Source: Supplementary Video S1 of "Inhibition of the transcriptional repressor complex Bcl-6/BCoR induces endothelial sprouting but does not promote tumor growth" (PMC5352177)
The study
The authors use siRNA to silence the transcriptional repressor Bcl-6 or its co-repressor BCoR in human blood microvessel endothelial cells (BECs, isolated from foreskin), and test what these proteins do in endothelial cell behaviour relevant to blood vessel formation.

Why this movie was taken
It is the live version of a spheroid sprouting assay otherwise scored at a fixed time of 18 h. Transfected BECs were formed into spheroids and embedded in a collagen matrix. Four panels: Bcl-6 siRNA (top left), BCoR siRNA (top right), control siRNA (bottom left), and control siRNA with VEGF at 30 ng/ml (bottom right). Imaging is bright field with no fluorescent marker; Z-stacks were taken every 9.5 min on a Cell-IQ system and rendered to video. The printed clock runs from 0 h to 17 h 23 min 35 s. Scale bar 400 µm (bottom left panel).

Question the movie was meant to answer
How does each spheroid's outline and the surrounding matrix change over time, and do the four conditions differ in whether, when and how far cells extend from the spheroid?

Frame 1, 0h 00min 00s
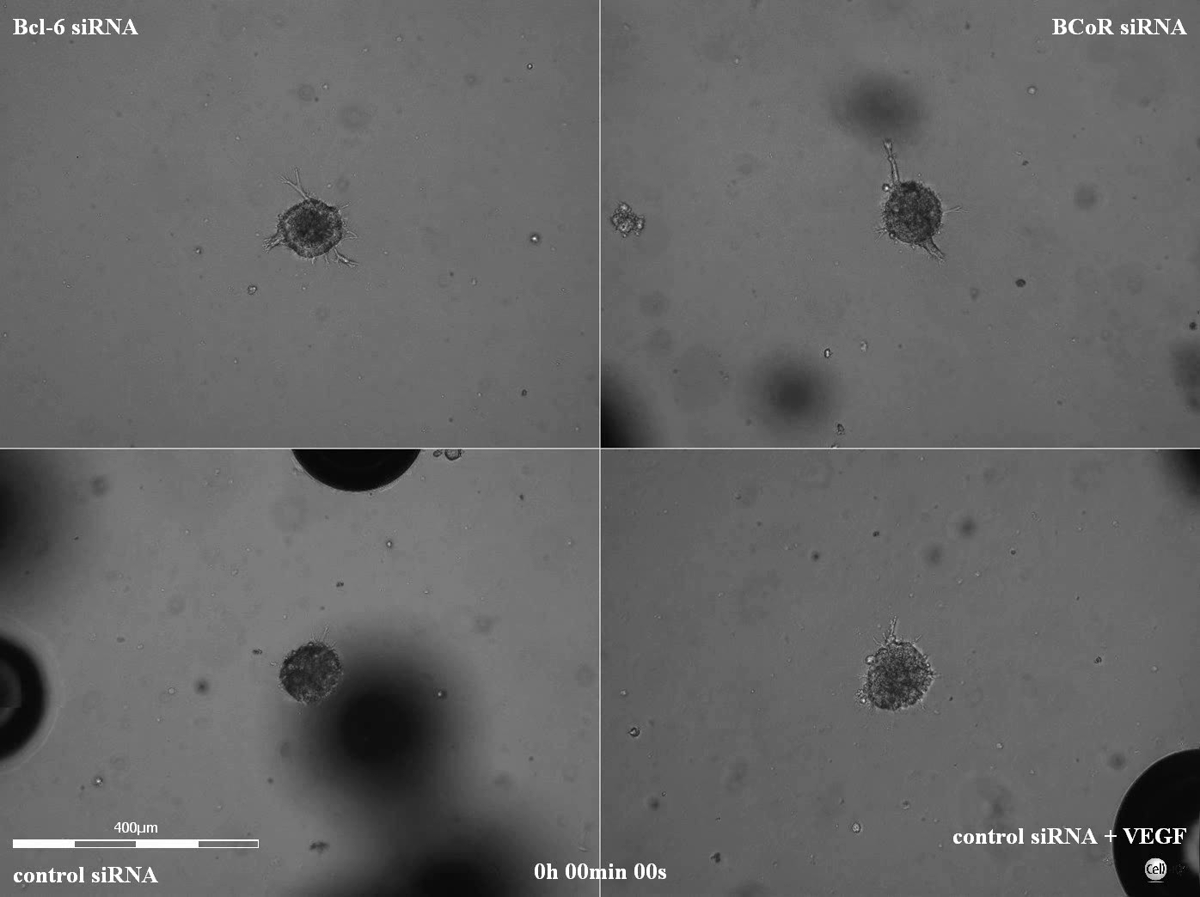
Each spheroid is a ball of human microvascular endothelial cells, about 100 µm across, held together by cell-cell adhesion and surrounded by collagen, a stand-in for the tissue a new vessel must invade. In sprouting angiogenesis generally, VEGF acting through VEGFR2 drives some cells to become invasive tip cells, which extend protrusions, pull on collagen and open a path with proteases, while Notch signalling holds their neighbours back as followers. Bcl-6, working with its co-repressor BCoR, silences target genes. The experiment asks whether losing either one releases or blocks this invasion, with control siRNA as the baseline and added VEGF as the positive control.

All four spheroids are compact, but their surfaces are already active. The Bcl-6-silenced cells have sent out several short processes from different sides, and the BCoR-silenced spheroid has the longest, roughly 70 µm, with a shorter one opposite. The control bears only fine, hair-like protrusions, and the VEGF-treated spheroid has a small tuft at one pole. Invasion therefore probably began between embedding and the start of imaging, so clock zero is not biological zero. The knockdown spheroids look ahead, but with one spheroid per condition this is only a hint. The large dark discs are probably bubbles or out-of-focus objects, not cells.

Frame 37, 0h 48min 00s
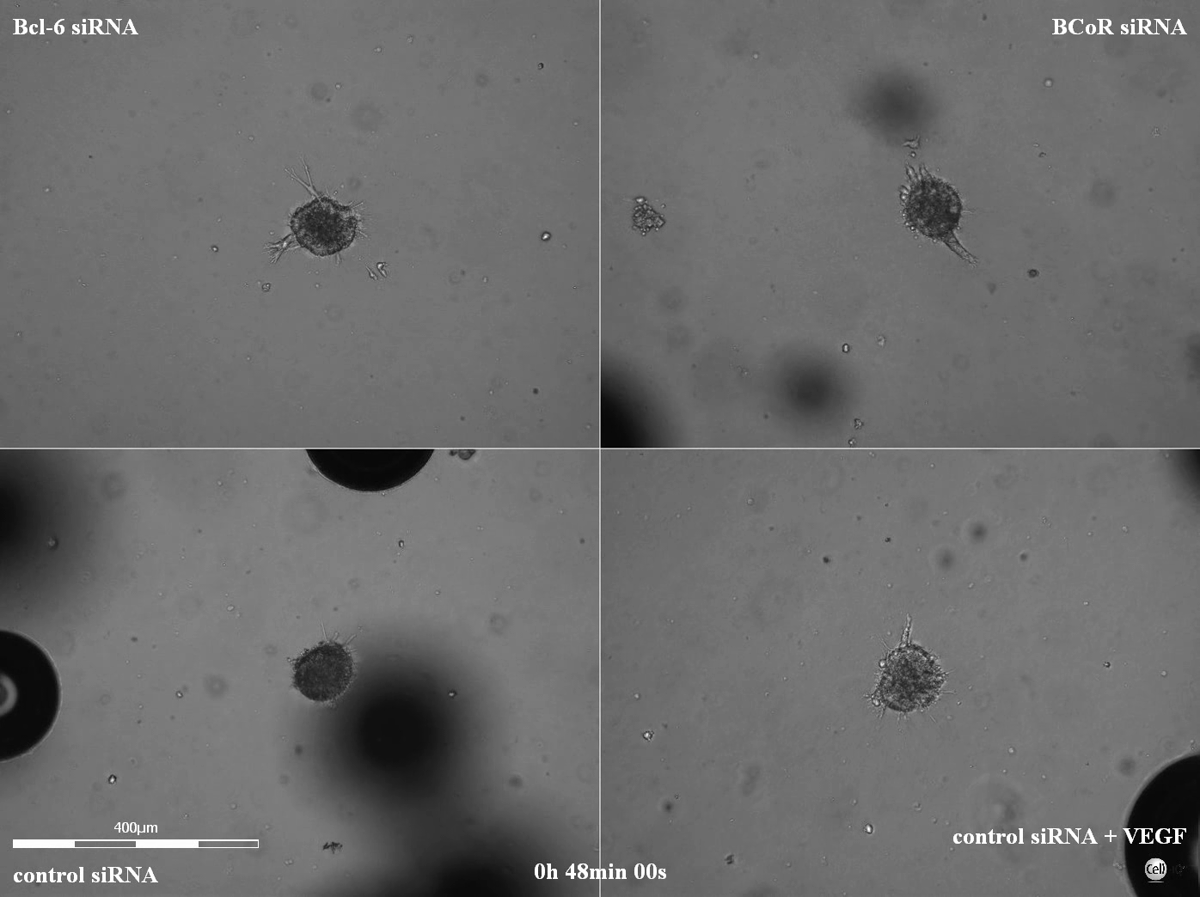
Sprouting is dynamic rather than steadily outward: endothelial cells extend new protrusions while some leaders let go of the spheroid. In the BCoR-silenced spheroid, the opposite process lengthens from about 45 to 65 µm, but the longest one thins to a fine thread within about 20 min and parts by about 29 min. Its tip rounds into a compact body, which has put out small processes again by 48 min, while shorter processes remain at its base. In the Bcl-6-silenced spheroid, one branched process lengthens at its front, then loses its rear link at roughly 30-38 min, leaving a small cluster about 50 µm beyond the edge. The process on the left side grows and branches.

Probably actomyosin tension overcame a thin rear or its junctions while the front stayed anchored in collagen. Rounding followed by respreading favours living cells over debris, though a shaft leaving focus could add to the gap. So the early knockdown lead was partly carried away by cells that left.

With VEGF, the polar tuft is becoming a distinct sprout and fine protrusions multiply around the surface. Control cells also extend more hair-like protrusions, probably actin-based filopodia probing the collagen, but no thick sprout. The shared shift of all four spheroids is stage drift, not migration.

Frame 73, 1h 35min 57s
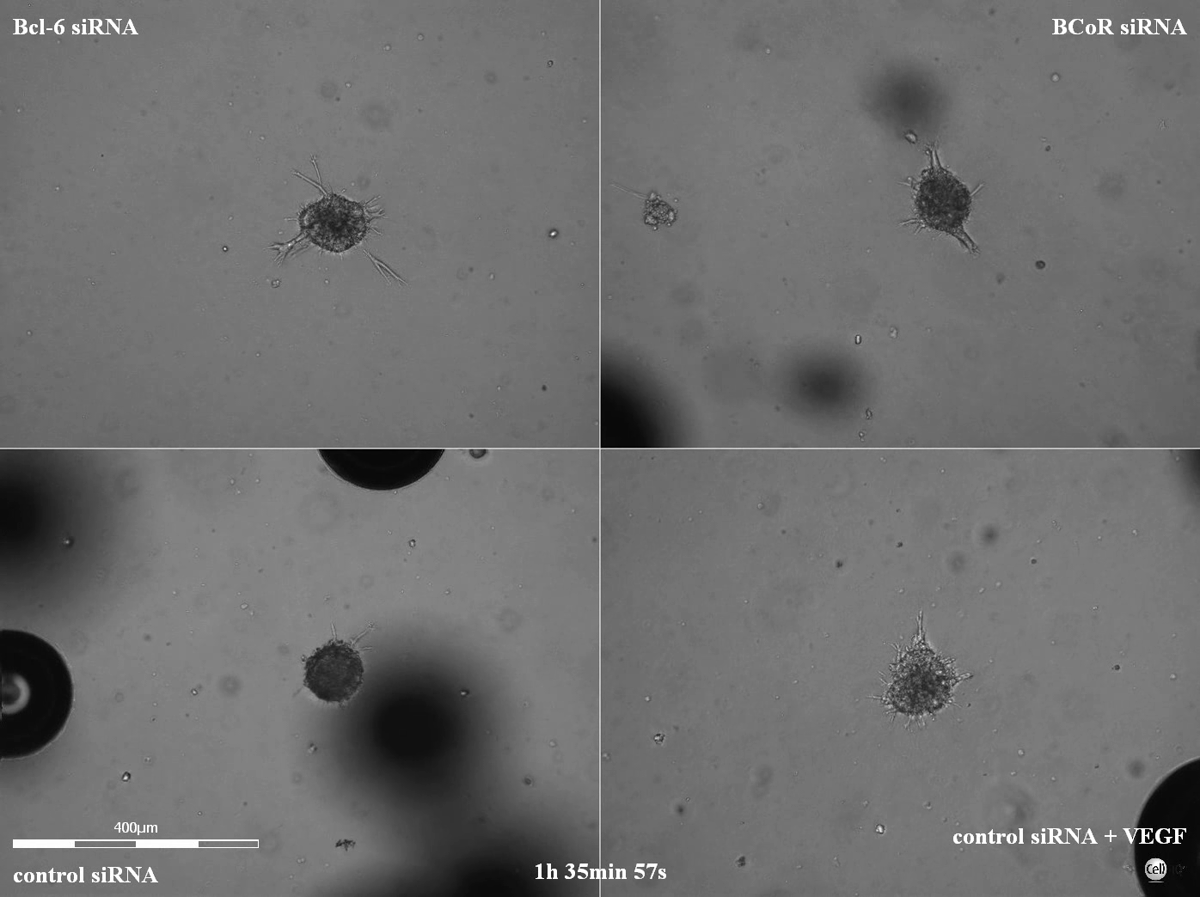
Endothelial cells that parted from the spheroid are spreading again, so the earlier breakage was not necessarily sprout failure. Beside the Bcl-6-silenced spheroid, the separated cluster stretches by about 1 h 07 min into a slender spindle pointing back toward the spheroid, nearly bridging the gap. This weakens cell death as the explanation here: probably a living cell is spreading along collagen and may be rejoining its followers, although part of a continuous process returning to focus could look similar. Other Bcl-6-silenced processes persist, and short new ones appear on the opposite flank.

In the BCoR-silenced spheroid, the separated body rounds up again, and the short processes left at the broken site lengthen toward it, while the opposite sprout shortens by about 15 µm.

With VEGF, the polar sprout broadens at its base, perhaps as followers enter, and the whole surface bristles with protrusions. Control cells lengthen a few thin processes, one to about 40 µm, but still form no thick sprout.

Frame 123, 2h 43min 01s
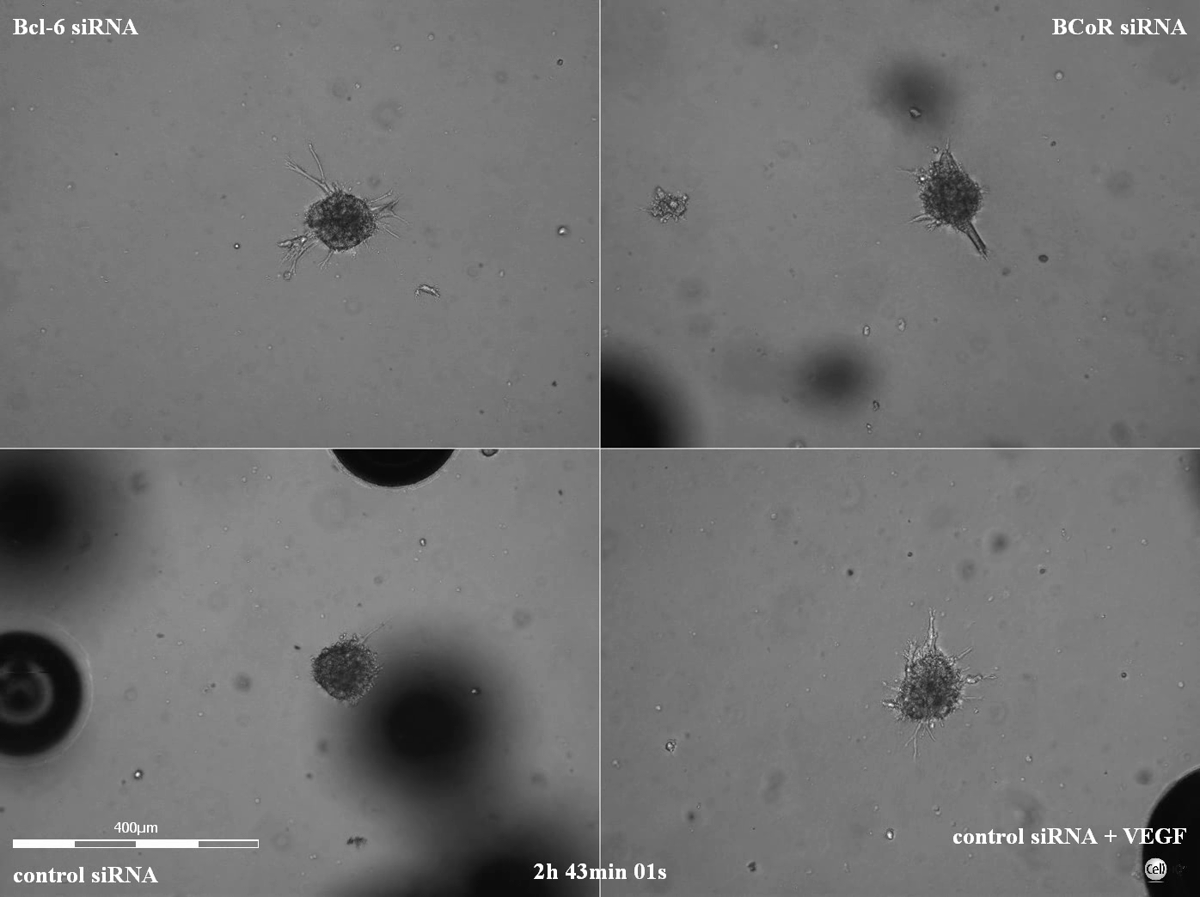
Endothelial cells are now leaving as individuals as well as extending sprouts, so invasion is outpacing cohesion in the knockdowns. The separated Bcl-6-silenced spindle does not rejoin its followers: its front creeps outward while its tail stays drawn out toward the spheroid until about 2 h 34 min. Within the next 10 min the tail is gone, leaving a compact body about 130 µm from the edge. This corrects my suggestion that it was rejoining. Probably its rear adhesions released suddenly and actomyosin contraction pulled the cell body toward a gripped front. Meanwhile two paired processes on the opposite side lengthen by roughly 20-30 µm, while the left sprout becomes more broken up.

The rounded body beyond the broken BCoR-silenced sprout also ends farther out, by roughly 35 µm, consistent with a migrating cell. The opposite sprout lengthens modestly and becomes a sturdier shaft.

With VEGF, the polar sprout extends slightly and protrusions from other sides lengthen, with no detached cell evident. Control processes mostly retract, leaving one faint thread: probing without stable invasion.

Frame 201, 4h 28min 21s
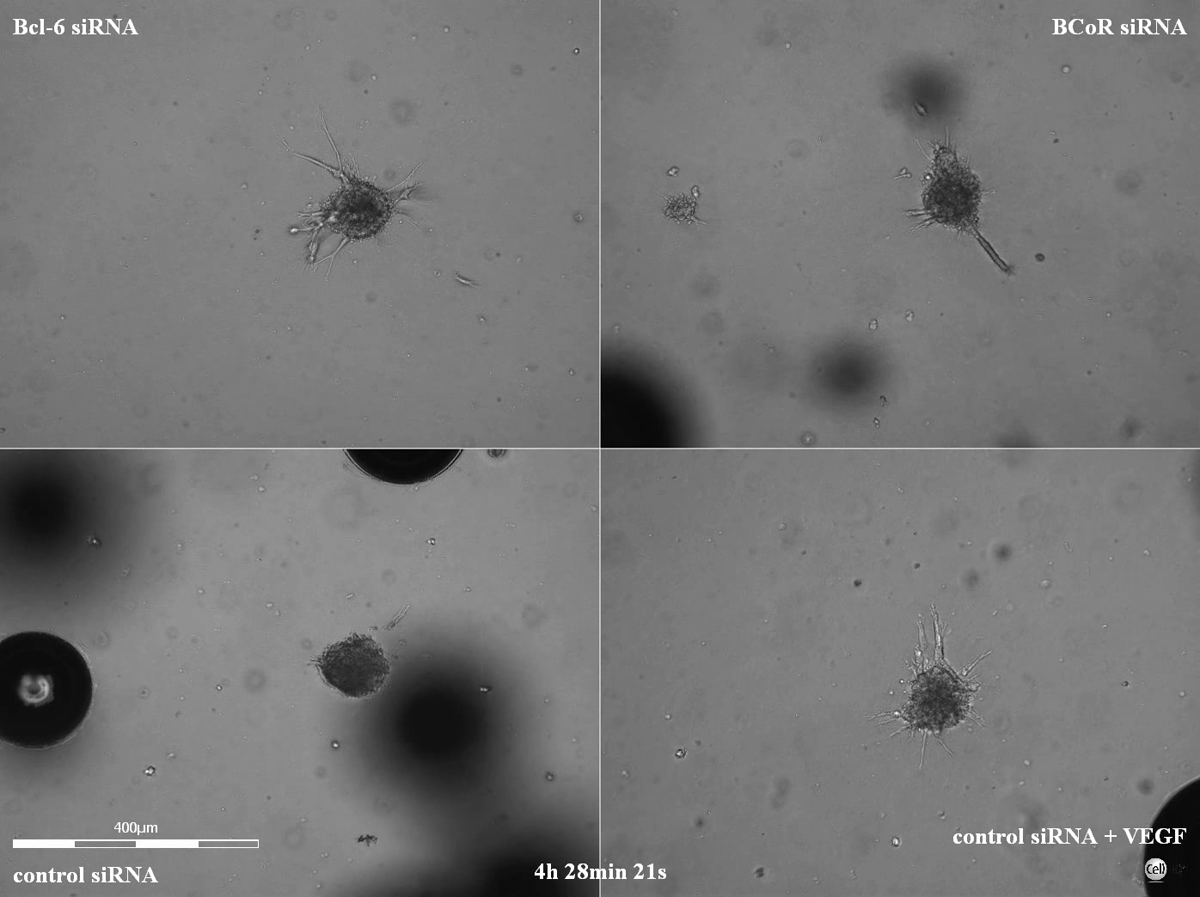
Endothelial cells are now turning exploratory protrusions into sustained sprouts. The surviving BCoR-silenced sprout grows from about 65 to 90 µm as a sturdy shaft, so its lead is holding. A continuous shaft suggests that pulling at the tip is matched by cell lengthening or follower supply, which bright field cannot separate. The Bcl-6-silenced paired processes diverge and gain roughly 25 µm, while the sprouts on the left thicken more than they advance.

The detached Bcl-6-silenced cell stays compact until about 3 h 12 min, then branches and elongates, ending roughly 30 µm farther out after drift is discounted. This fits cycles of contraction and protrusion in a living cell. The body beyond the broken BCoR-silenced sprout barely advances, weakening my suggestion that it is migrating. Another small cell leaves the flank of this spheroid by about 4 h 10 min and stays close by.

With VEGF, the polar sprout gains about 20 µm and a second process grows up beside it, perhaps with its own leading cell.

In the control, my "probing without stable invasion" was premature: the faint thread extends and thickens distally, with no clear link to the spheroid, though most of the surface stays quiet.

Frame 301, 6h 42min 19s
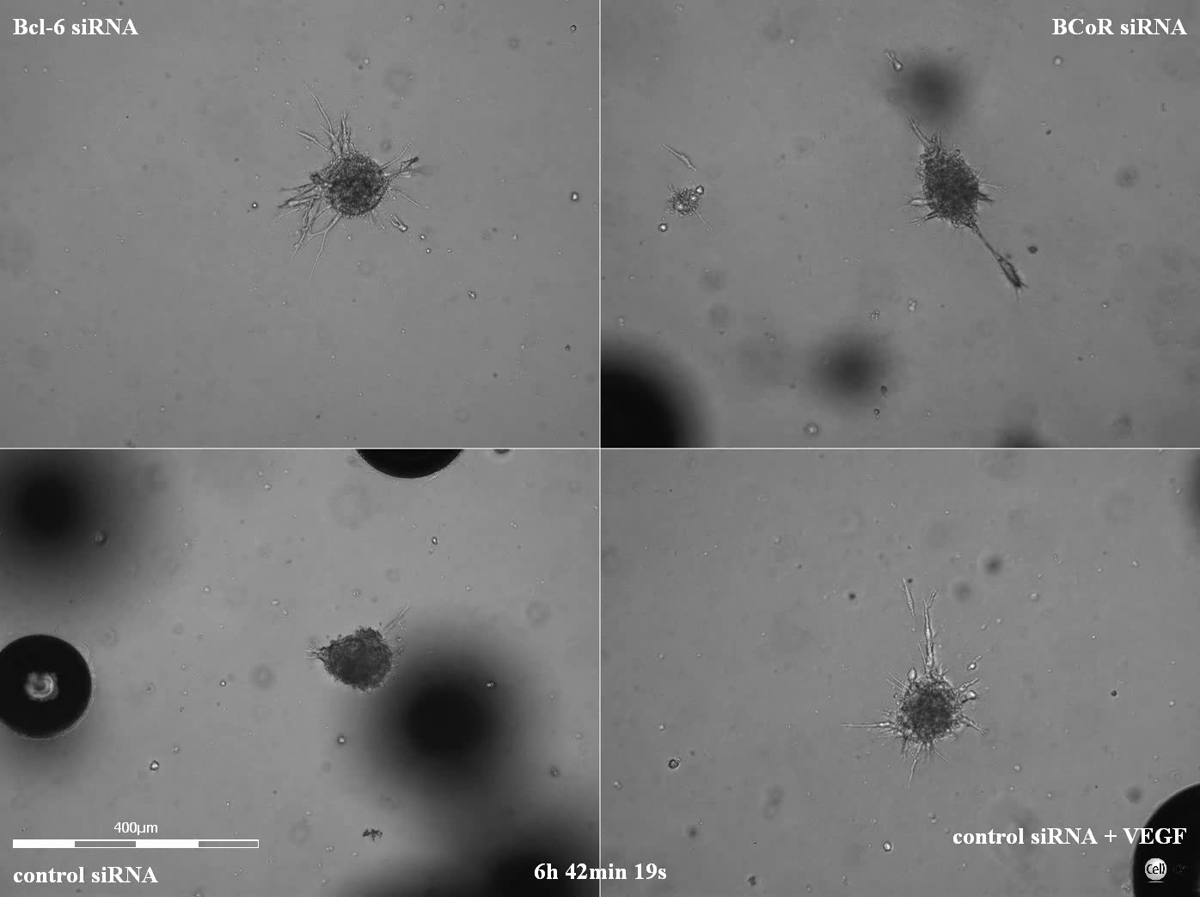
Endothelial cell movement proves reversible. The detached Bcl-6-silenced cell turns back, fastest around 5 h 06 to 5 h 35 min, rounding near 6 h 13 min and elongating again. It covers roughly 100 µm to end about 50 µm from the spheroid edge. The small cell that left the BCoR-silenced flank also returns, and is no longer separate by about 6 h 13 min. Adhesions probably re-formed on the inner side, but a chemical cue or collagen aligned by the spheroid's pull could also steer such cells. One of the Bcl-6-silenced paired processes loses its visible shaft, leaving a spindle, while neighbouring sprouts multiply.

The surviving BCoR-silenced sprout reaches about 125 µm. Its shaft thins while its end stays bulky, suggesting the leader's body advanced faster than followers filled in behind. The cell beyond the broken sprout advances roughly 70 µm and elongates, so it is migrating after all.

With VEGF, the polar sprout gains roughly 50 µm. The leader of the process beside it pulls in its rear by about 5 h 47 min, rounds at the front, then respreads as a free spindle. Control cells only roughen the surface and slightly enlarge a tuft.

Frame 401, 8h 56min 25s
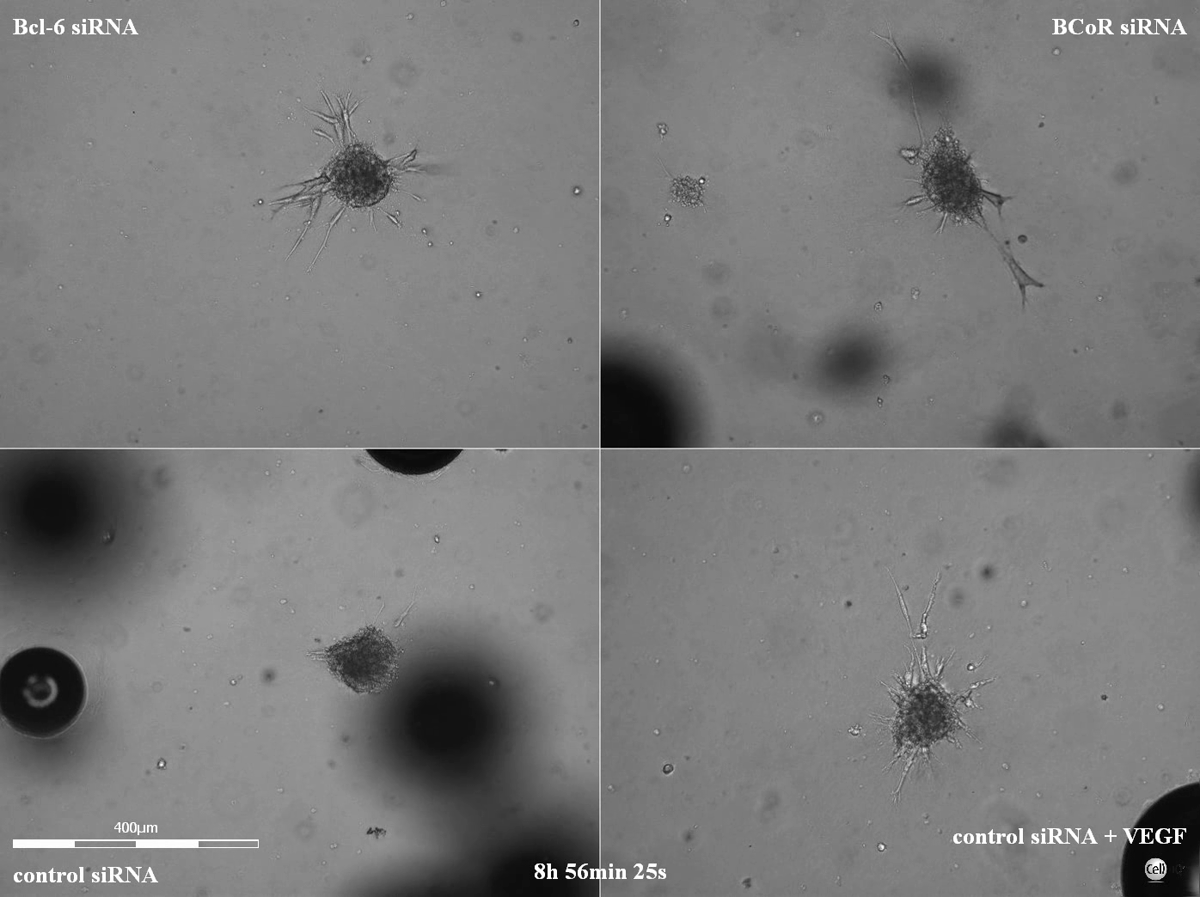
The endothelial cells are splitting leading ends into branches while separated cells go opposite ways. The surviving BCoR-silenced sprout gains about 25 µm, its end forking by about 7 h 20 min and spreading into two prongs. Probably competing protrusions both gripped collagen, stretching the cell between them. On the opposite side the outlying cell elongates, forks at its front and trails a thin tail that lines up with a process from the spheroid; together they span about 200 µm. A drawn-out tail, a process reaching back, or both could make this link. A rounded cell also emerges beside the spheroid.

The returning Bcl-6-silenced cell reaches the spheroid edge, rounds there near 8 h and extends outward again by about 8 h 16 min: leaving was not final, though restored junctions are not visible. A neighbouring thin process comes free as a spindle and moves outward. The left sprouts gain roughly 25 µm.

With VEGF, the second polar leader slips off its underlying sprout between about 8 h 36 and 8 h 56 min, so both now stand free, their rears touching. A side process also detaches, rounds and blebs, so separation is probably not confined to knockdowns. Other sprouts lengthen by about 30 µm. Control cells gain no new sprout; their detached-looking spindle persists, showing limited invasion without added stimulus.

